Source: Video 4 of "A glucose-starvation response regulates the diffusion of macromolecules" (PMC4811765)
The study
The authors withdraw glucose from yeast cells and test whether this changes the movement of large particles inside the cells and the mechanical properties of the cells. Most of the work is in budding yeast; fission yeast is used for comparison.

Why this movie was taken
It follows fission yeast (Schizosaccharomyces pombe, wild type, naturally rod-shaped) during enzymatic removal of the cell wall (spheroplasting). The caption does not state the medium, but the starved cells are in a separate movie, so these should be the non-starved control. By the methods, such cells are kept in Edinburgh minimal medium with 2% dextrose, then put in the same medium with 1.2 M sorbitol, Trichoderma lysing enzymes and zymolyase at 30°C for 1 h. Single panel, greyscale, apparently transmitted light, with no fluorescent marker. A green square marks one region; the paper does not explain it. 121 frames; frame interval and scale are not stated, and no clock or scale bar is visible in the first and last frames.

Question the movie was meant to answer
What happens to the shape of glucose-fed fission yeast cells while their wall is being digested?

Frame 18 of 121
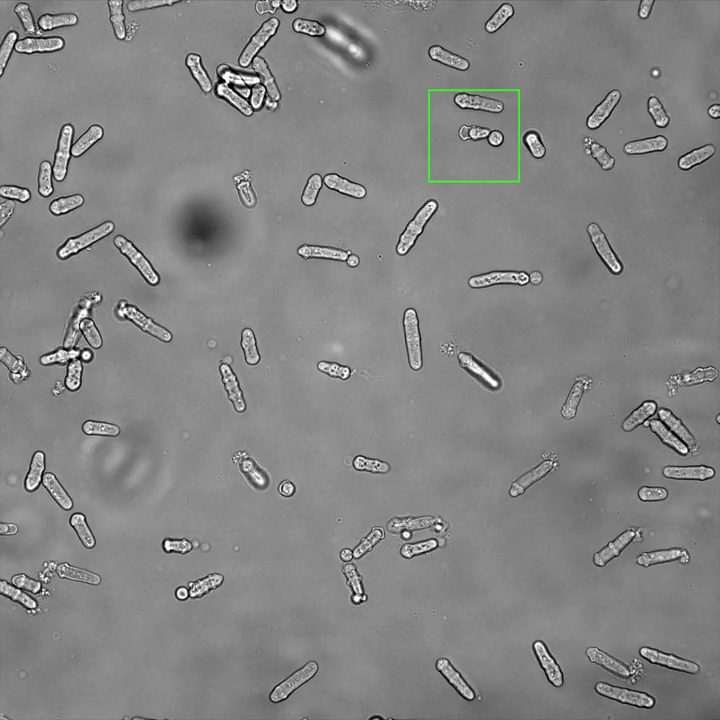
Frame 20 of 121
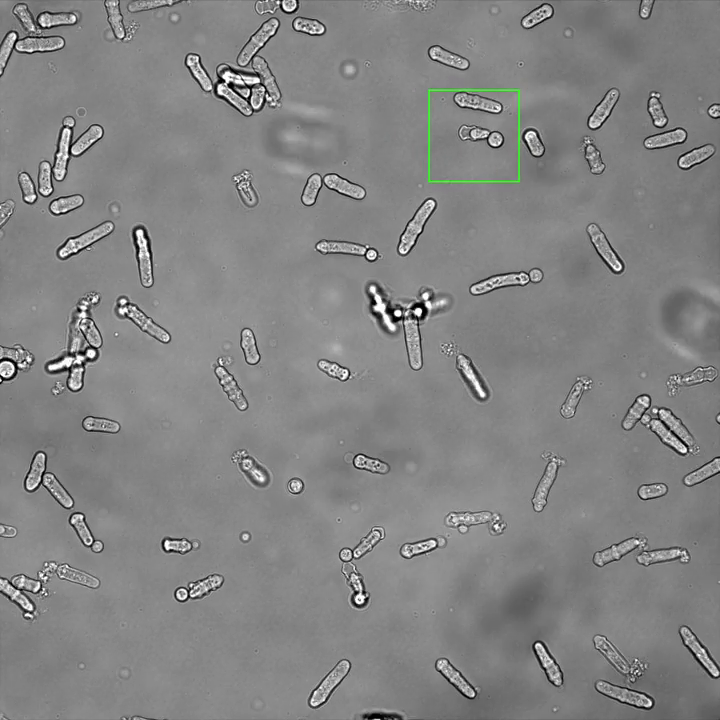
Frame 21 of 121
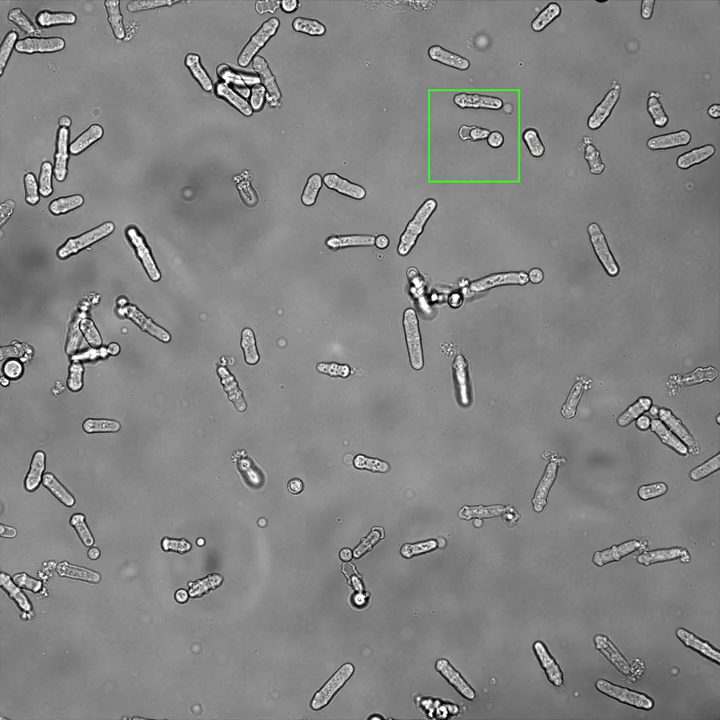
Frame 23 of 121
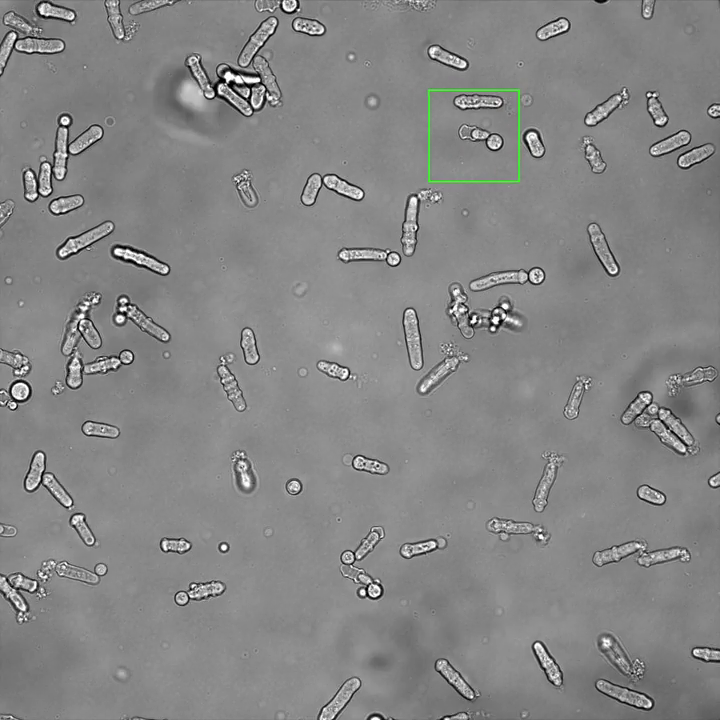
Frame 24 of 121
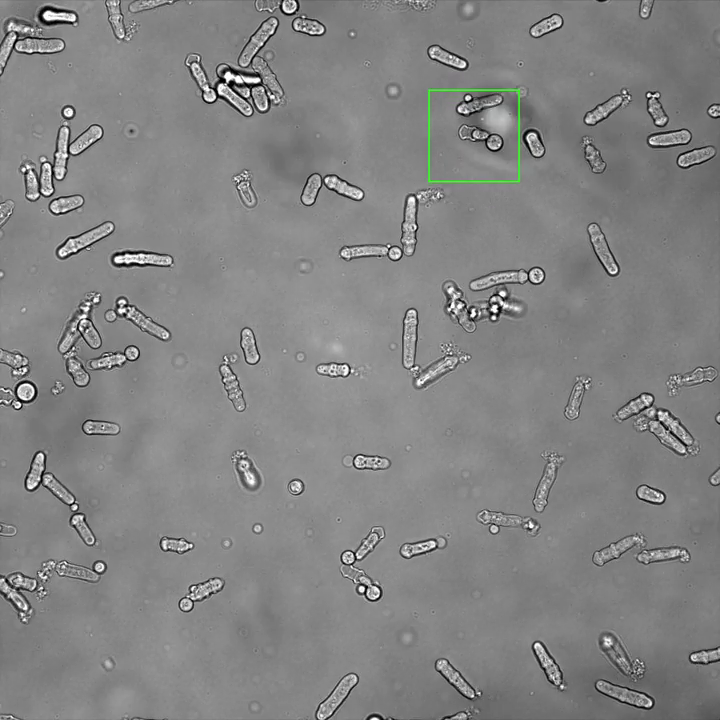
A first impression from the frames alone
Pale, nearly empty blebs beside a cell body that stays dense. Seen: a faint low-contrast sphere appears at one tip around frame 14, reaches about the rod's width and then hardly grows for tens of frames. A second pale sphere forms at the opposite tip by about 35-42. The rod between them stays dense, granular and wavy until it is knocked away at 66-69. This differs from boxed cells, whose spheres become as granular as the cell while the wall empties. Inference: a narrow opening or a dense cortex may let fluid cytosol or membrane out and hold back organelles, a sieving effect that would matter for whether this cytoplasm is fluid or a fluid-filled mesh. Permeable membrane ghosts are an alternative.

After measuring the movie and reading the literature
Some wall-stripped yeast push out pale bubbles first
In five of six yeast cells followed closely while enzymes opened the wall, the first thing pushed out was a pale, nearly smooth membrane bubble, but in a broader sample of eleven cells only two or three did this, and what fills the bubble was not tested.

What could not be tested comes first: these movies have no soluble marker, organelle label, leak dye or focal series, so the contents and integrity of the pale bubbles are inferred from transmitted-light contrast alone.

Fission yeast are rods because a stiff wall holds them. As the wall is digested, many squeeze out through a tip and become dense, granular spheres. In the flagged cell a faint sphere appears at the left tip at frames 9-10, grows until about frame 28 to nearly the rod's width, then keeps its size until passing cells displace it at 65-68. A second sphere forms at the other tip from frame 34.

The pallor is real. Against three dense blebs of similar radius, its rim is two to three times weaker and its interior three to four times smoother. It is not empty: its contrast rises as it grows, and the right sphere holds a few specks. Nor is the body unchanged. It loses 3-6% of outlined area, depending on baseline, its texture falls, and after frame 34 it pulls off the wall and condenses. The bleb's estimated volume exceeds the body's loss, which hints at added water (inference, one cell).

The first reader treated the boxed cell as different in kind. It is not so at onset: it too makes a smooth pale bleb, at frame 8, before its granular protoplast swells out beside it. Among six cells followed closely, the first bleb was pale and nearly smooth in five and granular in one. These were chosen because they bleb; in the broader montage only two or three of eleven were pale first, with sampling that could miss a brief stage. Of the five, one bleb (c7) later filled with granules, three were followed by a separate dense protoplast, and one, the flagged cell, stopped there. Three budding-yeast shmoos in Video 1 also show pale blebs beside dense bodies.

The best reading of the flagged cell is a bleb through a small opening that passed cytosol but not organelles (about 0.5). A leaky blister on an injured cell is a serious rival (about 0.27), since this body later condenses and some measurements overlap with dense blebs. Sieving by a cytoplasmic mesh, the reader's larger idea, is untested.

The paper reports only that fed cells round up. The nearest paper opened describes blebs through wall holes in a fission-yeast mutant. What remains new is the pale first stage in some wild-type cells, and it needs a soluble marker, organelle labels and an external dye.

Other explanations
1. Leaky ghost or dilute blister from an injured cell (about 0.27). For: the flagged body shrinks and condenses after f33; a large faint sphere grows beside a lysed cell (A); bleb volume exceeds the estimated body loss. Against: contrast rises and then holds for about 35 frames. E's pale bleb also gains contrast (rim -31 to -75 by f55), but focus is not excluded. An external dye would decide; not available.
2. Expelled vacuole (about 0.12). For: smooth and round; a vacuole-like body sits near the tip in c10. Against: grows continuously from almost nothing, and c7's bleb later fills with granules (1 cell).
3. Focus (about 0.06 as the full explanation). For: early dark centre with bright ring (f11-16; c7 f13-15). Against: low contrast persists at f28-62 in a sharply rimmed sphere beside an in-focus body. The early reversal should not be read as density. No focal series exists to test it.
4. Drifting vesicle that stuck (under 0.03). Against: grows in place from f9-10 and moves with the rod.

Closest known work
PMC3892166 (passages opened) is the nearest: in a fission-yeast pck2 mutant recovering from protoplasting, pressure-driven protrusions flow out through wall holes, resemble mammalian blebs, may pinch at the neck or detach, and can receive a nucleus by flow. Same: bleb through a wall hole, neck, detachment. What is left as new: wild-type cells during digestion, and a pale nearly smooth first bleb (5 of 6 close-ups) with granules entering later in 1.
PMC10274794 (keyword passages opened): fission-yeast protoplasts as osmometers; no bleb passage found.
PMC6391022, PMC7817837 (abstracts only), PMC13008352 (abstract only): cytoplasmic inflow, fluid bleb cytoplasm, sponge-like cytoplasm in animal cells.
PMC5589764 (abstract only): bacterial membrane protrudes through wall holes and is released as vesicles.
PMC1564437 could not be opened.

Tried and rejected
First crops were mislocated. The first automatic bleb fit jumped to the body rim and was replaced by seeded fits; radii at f11-14 there are unreliable because the ring is inverted. Hough detection gave many false circles; only visually checked entries used.
Measurements against my reading: at f9 the boxed cell's pale bleb (rim -24, inner +45, SD 5) and its granular bleb (rim -26, inner +35, SD 14) differ in texture, not rim contrast; E's pale bleb is as bright inside (+29 to +35) as dense blebs and later reaches dense-bleb rim depth (-75); the right bleb's texture (SD 9-15) overlaps young granular blebs. Body loss depends on the baseline (3% or 6% of area), and body texture falls. Montage count is 2-3 of 11.
Rejected: the reader's view that this and the boxed cell are different in kind at onset; my own wider claim that most cells are pale-first. Body area at f34-59 could not be segmented reliably.

